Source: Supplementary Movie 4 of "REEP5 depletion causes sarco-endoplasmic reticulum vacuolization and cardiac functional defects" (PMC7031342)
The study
REEP5 is a membrane protein of the sarco-endoplasmic reticulum, found in heart muscle cells. The authors lower or remove it in cultured mouse heart muscle cells, in mice and in zebrafish embryos, and examine the cells and the hearts. In zebrafish they use a morpholino, CRISPR/Cas9 injection at the one-cell stage, and germline mutants.

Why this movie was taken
It belongs to a dose series in which embryos received 1x, 2x or 3x amounts of a guide RNA against reep5 (cut site in exon 3) together with Cas9. This embryo received 1x, the lowest dose, and was filmed alive at 96 hours post fertilization. It is an injected (F0) embryo, not a germline mutant. Single panel, colour bright-field, taken on a Zeiss AXIO Zoom V16 at x63 magnification according to the methods; no fluorescent marker is used. The viewing side, frame interval and scale are not stated, and no clock or scale bar is printed.

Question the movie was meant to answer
At this dose, what does the heartbeat look like, and how do the movements of the atrium and ventricle relate to each other in time?

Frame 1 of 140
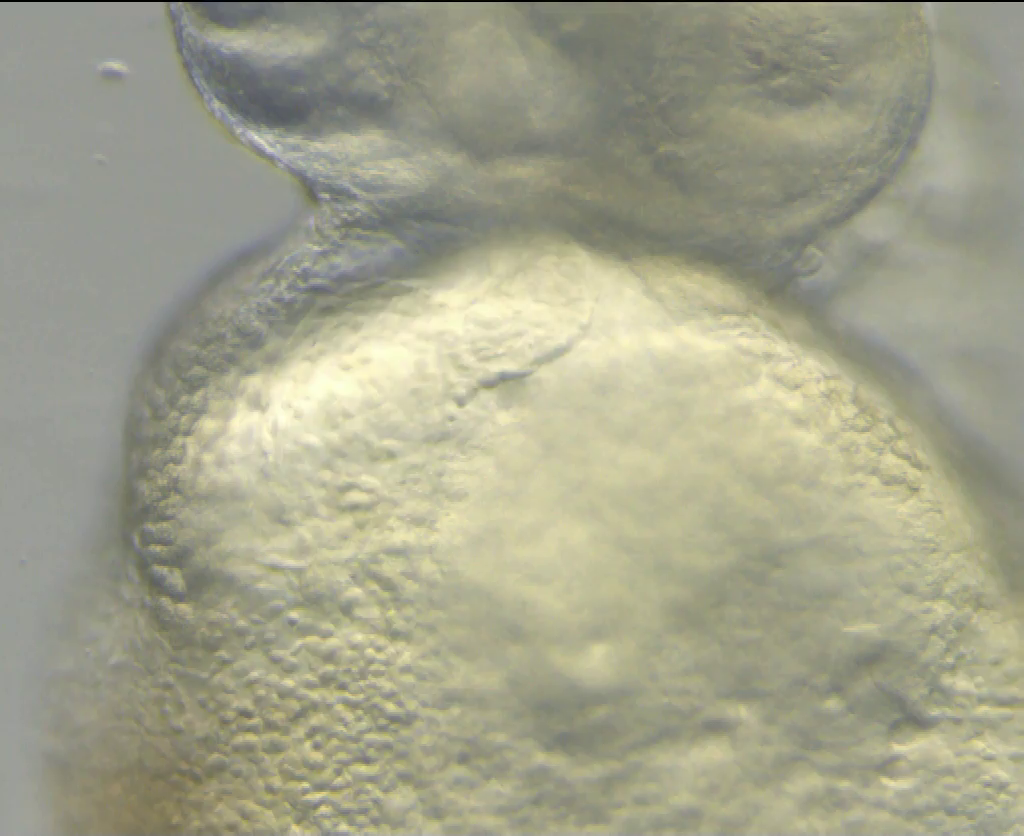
The system is the two-chambered heart of a living four-day zebrafish. Normally, pacemaker cells at the venous inflow fire first, the atrium contracts, conduction slows at the atrioventricular canal, and the ventricle then squeezes blood into the outflow tract. In each cardiomyocyte, excitation raises cytosolic calcium, partly by release from the sarcoplasmic reticulum, and reuptake allows relaxation. REEP5 sits in that membrane, and in cultured mouse cardiomyocytes its depletion disrupts calcium cycling and weakens contraction [PMC7278519]; losing it here could weaken contraction, slow relaxation or disturb the atrium-to-ventricle sequence. Cas9 editing in an injected embryo is usually mosaic, so at this lowest guide dose edited and unedited cardiomyocytes probably share the same heart.

The head narrows to a neck-like junction above a broad, rounded, translucent bulge, probably the pericardial region with yolk behind it. The study's control embryos of the same age have no such bulge: their heart sits snugly between jaw and yolk. Fluid has therefore probably accumulated around the heart, as often happens when pumping is poor, although the viewing side differs and a still cannot separate fluid from swollen yolk. The crowded, rounded bodies along one flank may be blood cells pooled in or near the inflow, although yolk or surface cells could look similar. Without a label, refractive edges alone do not separate atrium from ventricle here, and a single still cannot show whether either is contracting, filling or resting.

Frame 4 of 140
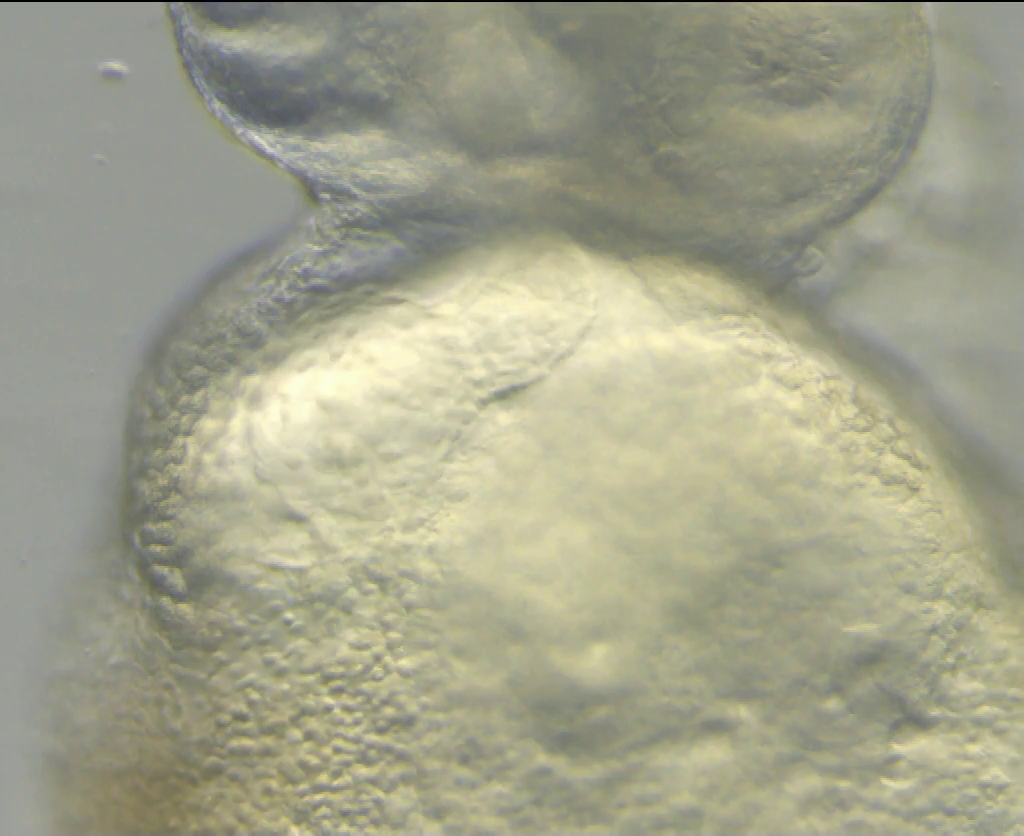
One heart chamber reaches its fullest and is probably passing from filling to contraction. Over the first three frames its wall bows out from the neck junction toward the crowded round bodies, and rounded bodies, probably blood cells, lie within it. By frame 4 they are no longer distinct, and a smooth, rounded wall outlines the chamber. The dark fold on the head side, next to the yolk, probably belongs to a neighbouring chamber. It holds its place at first, then begins to swing toward the yolk between frames 3 and 4, as it would if that chamber were starting to receive blood.

The packed bodies next to the full chamber rearrange from frame to frame while nearby surface features hold still. This strengthens the reading that they are blood cells, probably pooled at the venous inflow. A chamber that fills next to that pool is probably the atrium, whose cardiomyocytes relaxed as the sarcoplasmic reticulum took calcium back up. Part of the sharper outline could come from the wall swinging into focus, and fast motion could blur the cells inside. No transfer between chambers can be followed yet, so atrium-to-ventricle timing remains open.

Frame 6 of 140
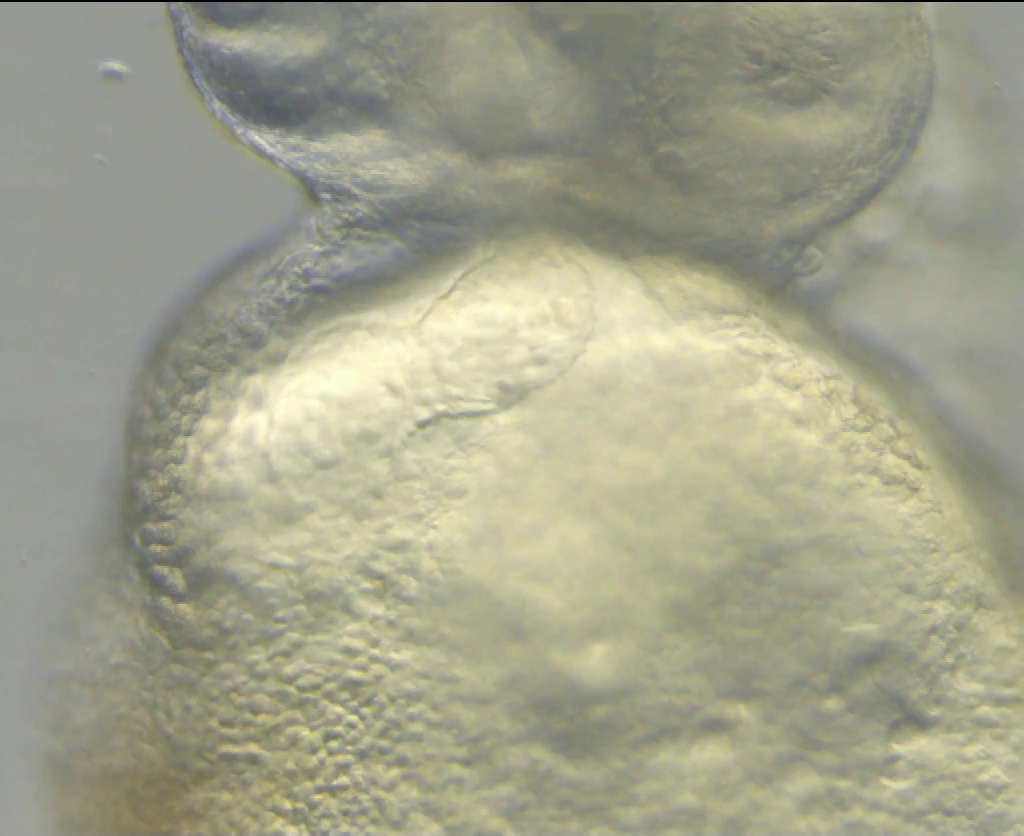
The two chambers now appear to move in opposite directions: the chamber beside the round-cell pool contracts while its neighbour under the head probably fills. The wall that bulged toward the pool starts to draw in by frame 5 and has clearly retreated headward by frame 6, its free outer wall sinks inward too, and granular, cell-like texture shows again where it had been. Meanwhile the head-side compartment gains a sharp outer edge, and the dark fold along its yolk side lengthens and bows outward. The narrowing between the compartments is probably the atrioventricular canal.

If the pool marks the inflow, this is atrial systole: calcium released in atrial cardiomyocytes shortens them and pushes blood into a relaxed ventricle. The pool moves abruptly away from the heart between frames 5 and 6, which fits some blood being pushed back into the veins by the same contraction. That would mean the atrium-to-ventricle order is preserved here, though ventricular contraction must follow to confirm it. Individual blood cells cannot be followed through the canal, and a twisting heart moving through focus could exaggerate the exchange.

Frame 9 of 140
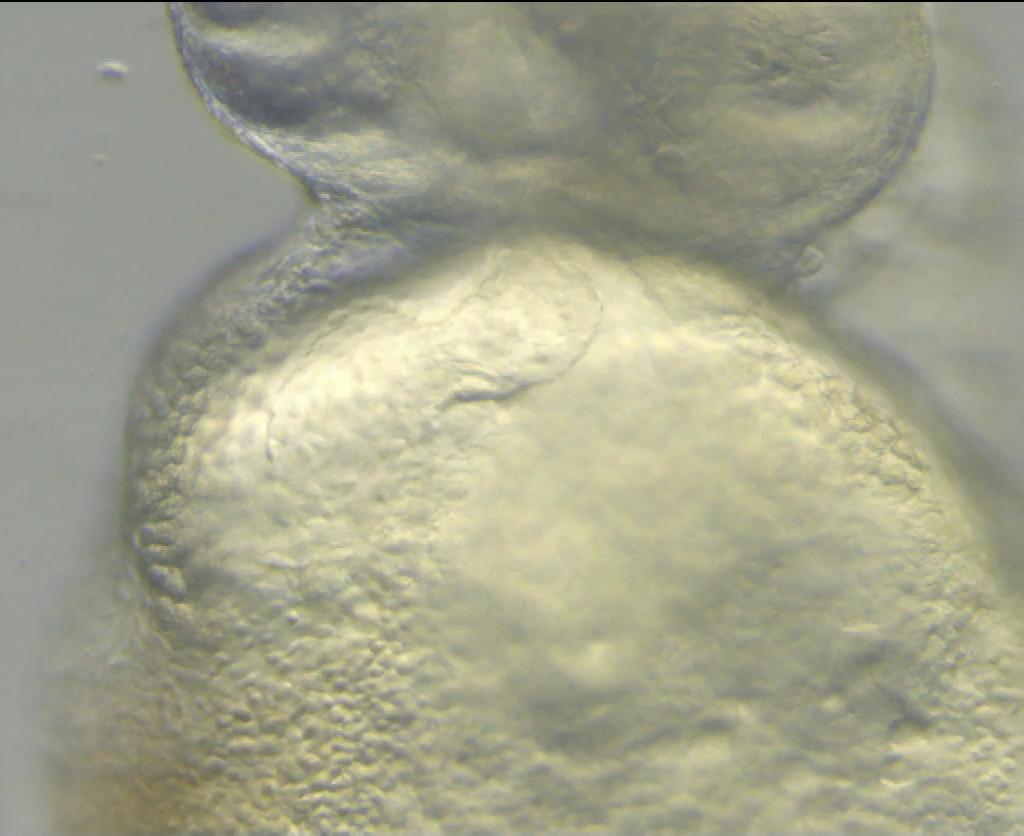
The head-side chamber is probably starting its own contraction while its neighbour refills, which is the step the atrium-to-ventricle order predicted. Frame by frame, the dark fold at the narrowing and the notch opposite it shift away from the pool, toward the head-side chamber's far tip. That tip moves outward only a little, so the chamber shortens modestly along its axis, and its yolk-side wall gathers into a doubled crease.

On the other side of the narrowing, the pool-side chamber's far wall stays nearly in place but becomes sharper, so that chamber lengthens. In other hearts, a contracting ventricle pulls the atrioventricular canal toward itself and stretches the relaxing atrium, helping draw in venous blood; the same could be happening here. The chambers therefore still seem to alternate rather than contract together. The change is small, however, and displacement or rotation of the whole head-side chamber could explain part of it. Chamber identity still rests on the pool marking the inflow.

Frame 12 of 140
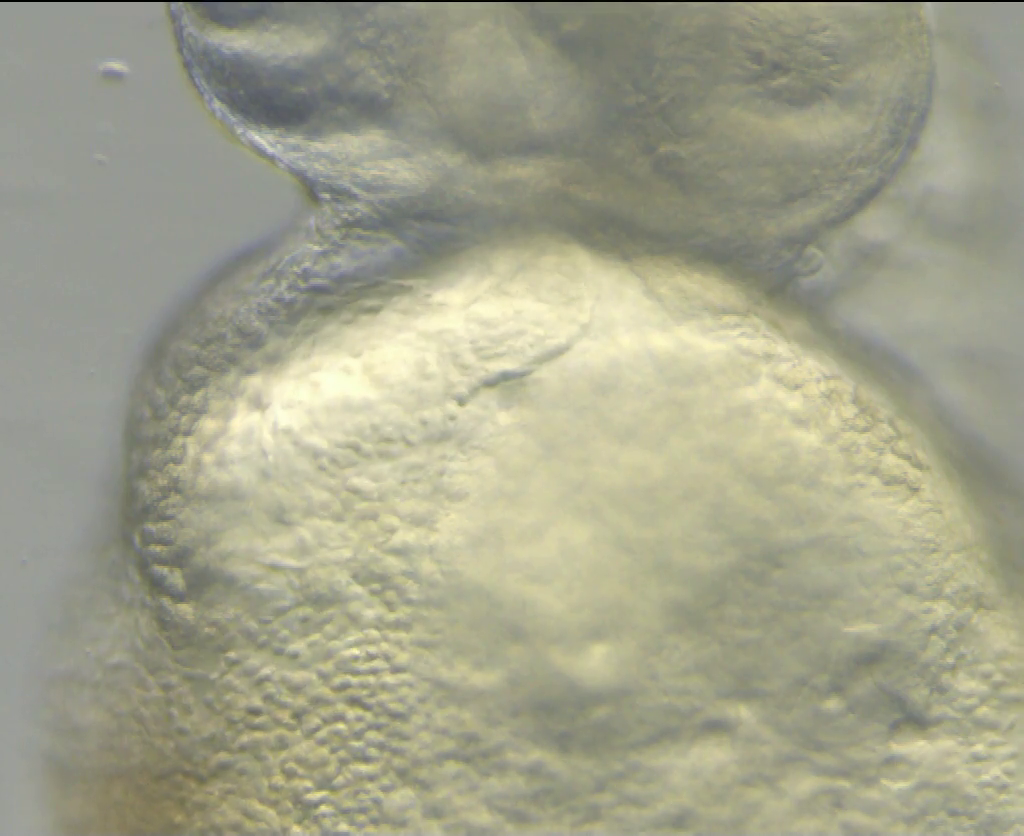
The head-side chamber, probably the ventricle, is now in clearer systole. Its yolk-side wall draws steadily toward the head across the interval, the doubled crease merges into one oblique edge, and the chamber narrows. The narrowing between the chambers keeps moving toward the far tip, while the tip stops moving outward and draws slightly inward as it fades. Walls converging like this fit cardiomyocytes shortening better than a shift of the whole chamber, although rotation through focus could still contribute.

The pool-side chamber refills at the same time. Its free outer wall, on the side away from the yolk, bows steadily outward, and a row of rounded bodies emerges along its yolk-facing side, leading toward the narrowing, while the pool behind moves toward the heart. The bodies are probably blood cells entering a relaxed atrium, but could be cells of its wall coming into focus; its far edge blurs, so its full volume cannot be measured. The sequence so far supports ventricular contraction following atrial contraction; whether every beat does so needs more cycles.

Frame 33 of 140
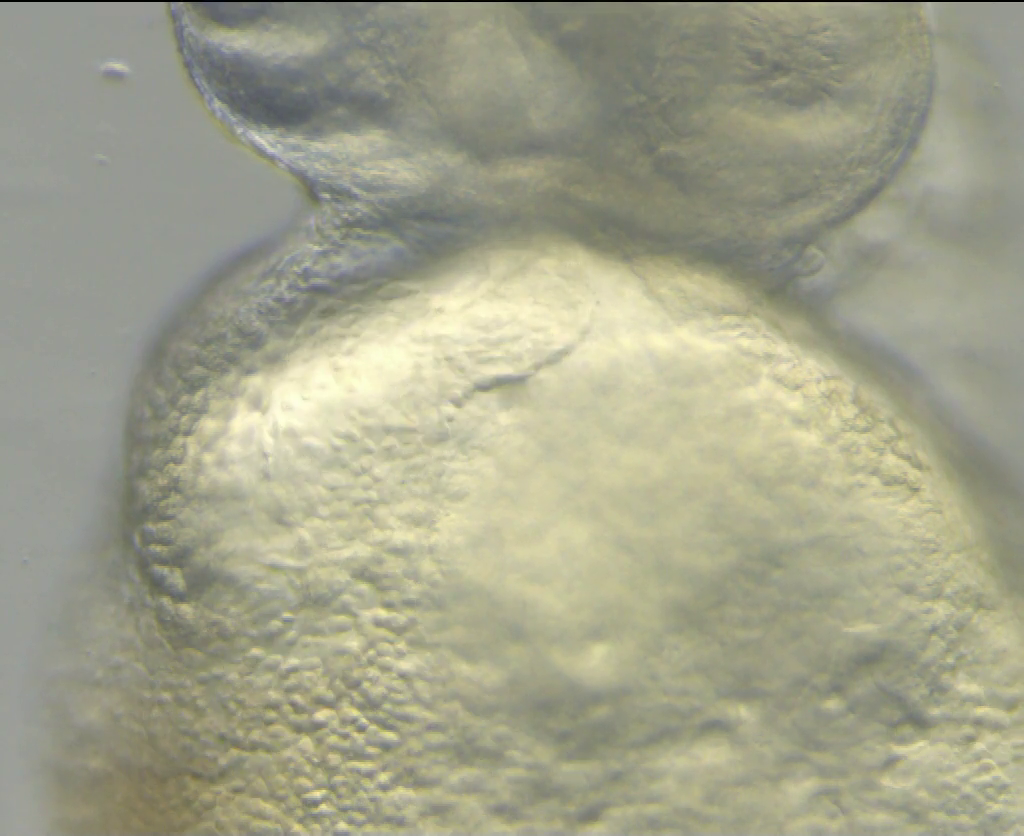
The heart keeps the same alternating beat: over the next two full cycles, each movement of the pool-side chamber, probably the atrium, is followed by one of the head-side chamber, probably the ventricle. The atrial wall rounds out over the blood-cell pool, then retreats headward as the ventricular outline broadens and its yolk-side edge lengthens. That edge then folds into a doubled crease, the narrowing shifts toward the ventricular tip, and the crease merges into one oblique edge. The exchange takes only about a third of the cycle; the later configuration changes more slowly, over more than half of it, fitting ventricular systole with atrial refilling.

Rounded bodies beside the narrowing reappear in this late phase, but arranged differently from before, which favours moving blood cells over fixed wall cells. The matching phase and unchanged bulge suggest steady, one-to-one coupling, probably because enough cardiomyocytes retain working calcium cycling. This does not establish normal contraction strength, and REEP5 loss in these cells is unmeasured.

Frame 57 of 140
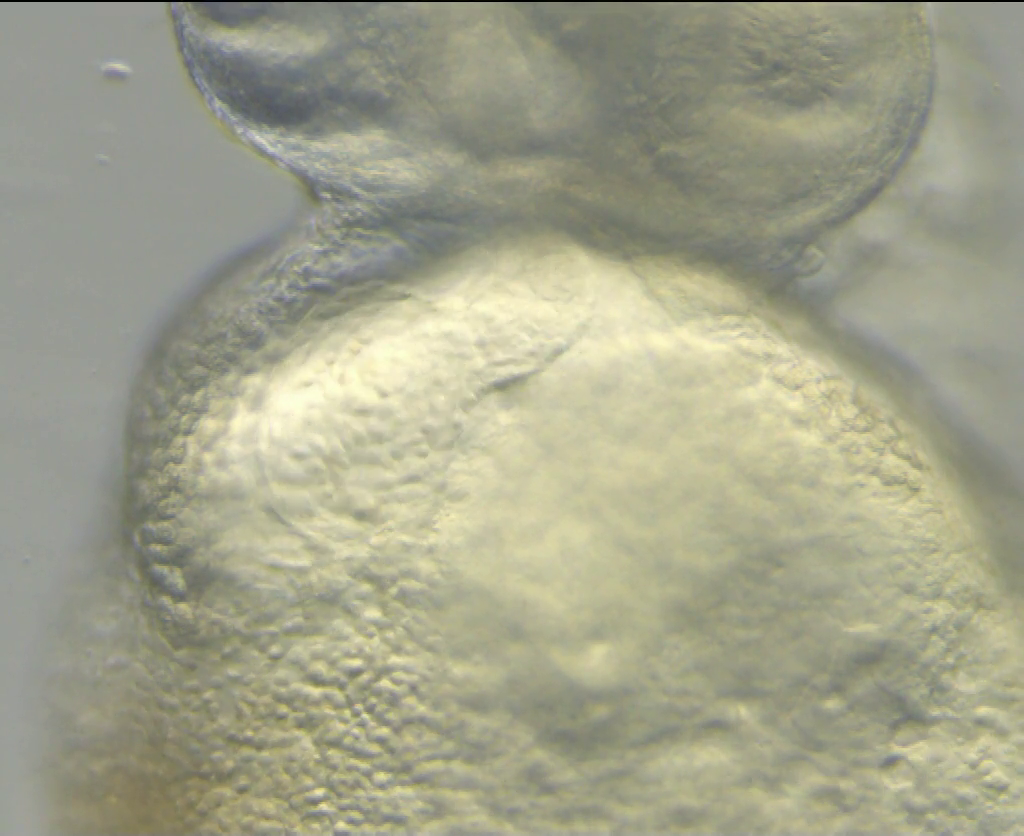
The heart keeps its one-to-one, atrium-then-ventricle sequence, with no dropped or extra beat in the two cycles followed here. The pool-side chamber, probably the atrium, carries a smooth rounded wall over the blood pool, then pulls back quickly as the head-side chamber broadens and its yolk-side crease reappears. That crease then flattens into an oblique edge over most of the remaining cycle. The ventricle widens abruptly just as the atrium shrinks, which suggests that atrial contraction drives much of its filling; in weak-atrium mutant zebrafish, which lack effective atrial contraction, flow through the ventricle falls [PMC5679653].

Rounded bodies gather inside the atrial outline as the ventricle narrows, and by the current frame a curved wall encloses them; they were much less evident just after the atrial wall retreated. This strengthens the reading of them as blood cells entering the relaxed atrium, though focus could contribute. The atrium now looks near full, ready for its next contraction. The pericardial bulge is unchanged. Conduction and calcium cycling are probably sufficient to sustain this rhythm, but ejected volume cannot be judged from outlines alone.

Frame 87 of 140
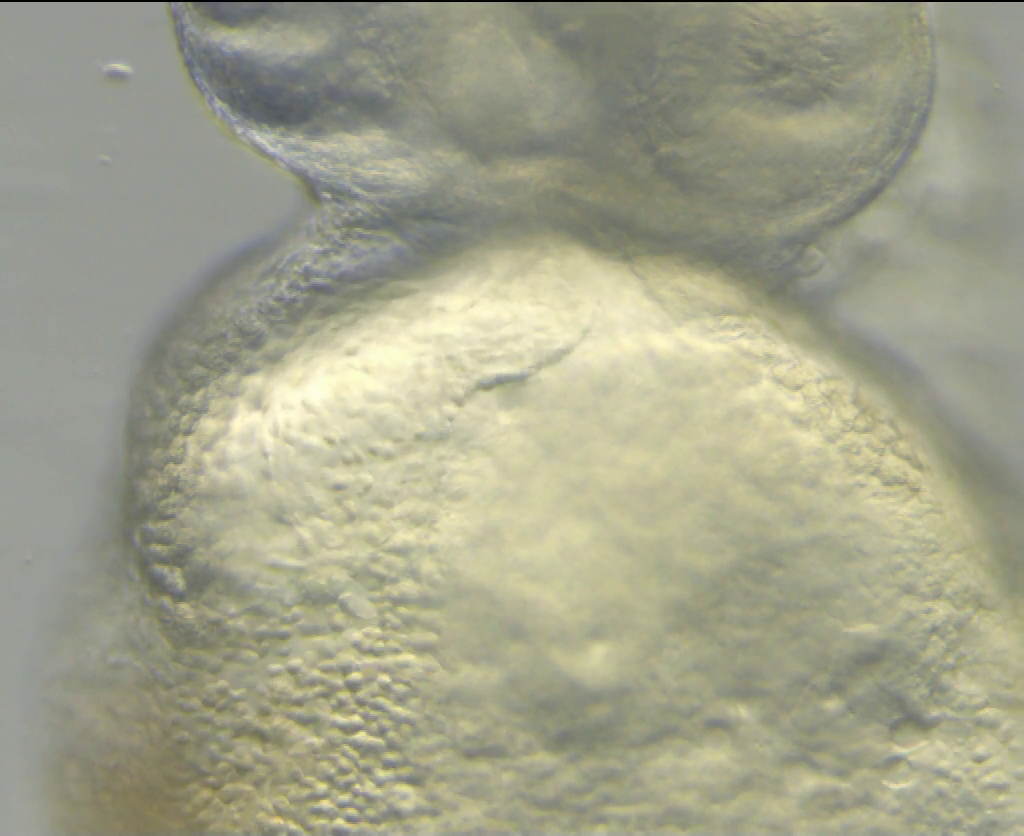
The heart sustains the same one-to-one beat through three more cycles, and the system's overall state is unchanged. In the latest cycle the atrial wall rounds out and retreats toward the head just as the ventricular edge lengthens, then that edge folds into a doubled crease and settles into an oblique edge. The ventricle is now in its slower late phase, while rounded bodies reappear beside the narrowing, fitting a refilling atrium.

The cluster of bodies becomes distinct late in the cycle and fades within about a frame as the atrial wall turns smooth and rounded, just before that wall retreats. The ventricle starts to widen at this same moment, so the fading probably marks the onset of atrial contraction, with cells leaving or moving too fast to resolve; a wall swelling through focus could also hide them, so it does not measure ejection. Their return in each cycle, in a new arrangement, favours blood entering.

The repeated order suggests stable pacemaking and atrioventricular conduction, probably with calcium cycling sufficient to support them. The pericardial bulge persists, so regular timing does not show that pumping is normal.

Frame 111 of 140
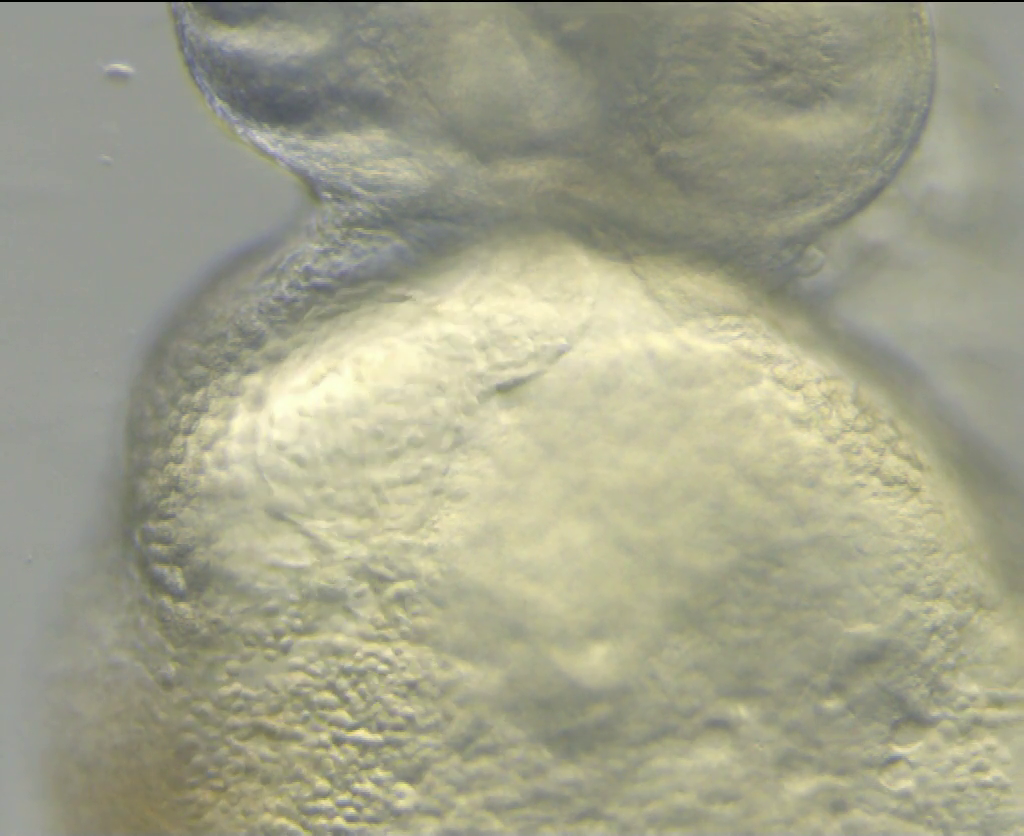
The heart's rhythm and overall state are unchanged: each atrial contraction is still followed by one ventricular contraction, with no skipped or extra beat in this cycle. The atrium again becomes smooth and rounded, then withdraws headward within about two frames as the ventricle reaches its broadest outline. The ventricle narrows more gradually over the following frames, while rounded cells gather inside the atrium and its curved far wall reappears, leaving it nearly full now.

At the ventricle's fullest point, a fine curved boundary crosses the heart at the narrowing, strengthening its identification as the atrioventricular junction. Its shift toward the ventricular tip as the ventricle narrows fits ventricular shortening that stretches the relaxing atrium, although rotation may contribute.

Cardiomyocytes therefore probably retain enough calcium release and reuptake to contract and relax in sequence at this dose. The persistent bulge and cell pool leave pumping efficiency unresolved, and REEP5 loss here remains unmeasured.

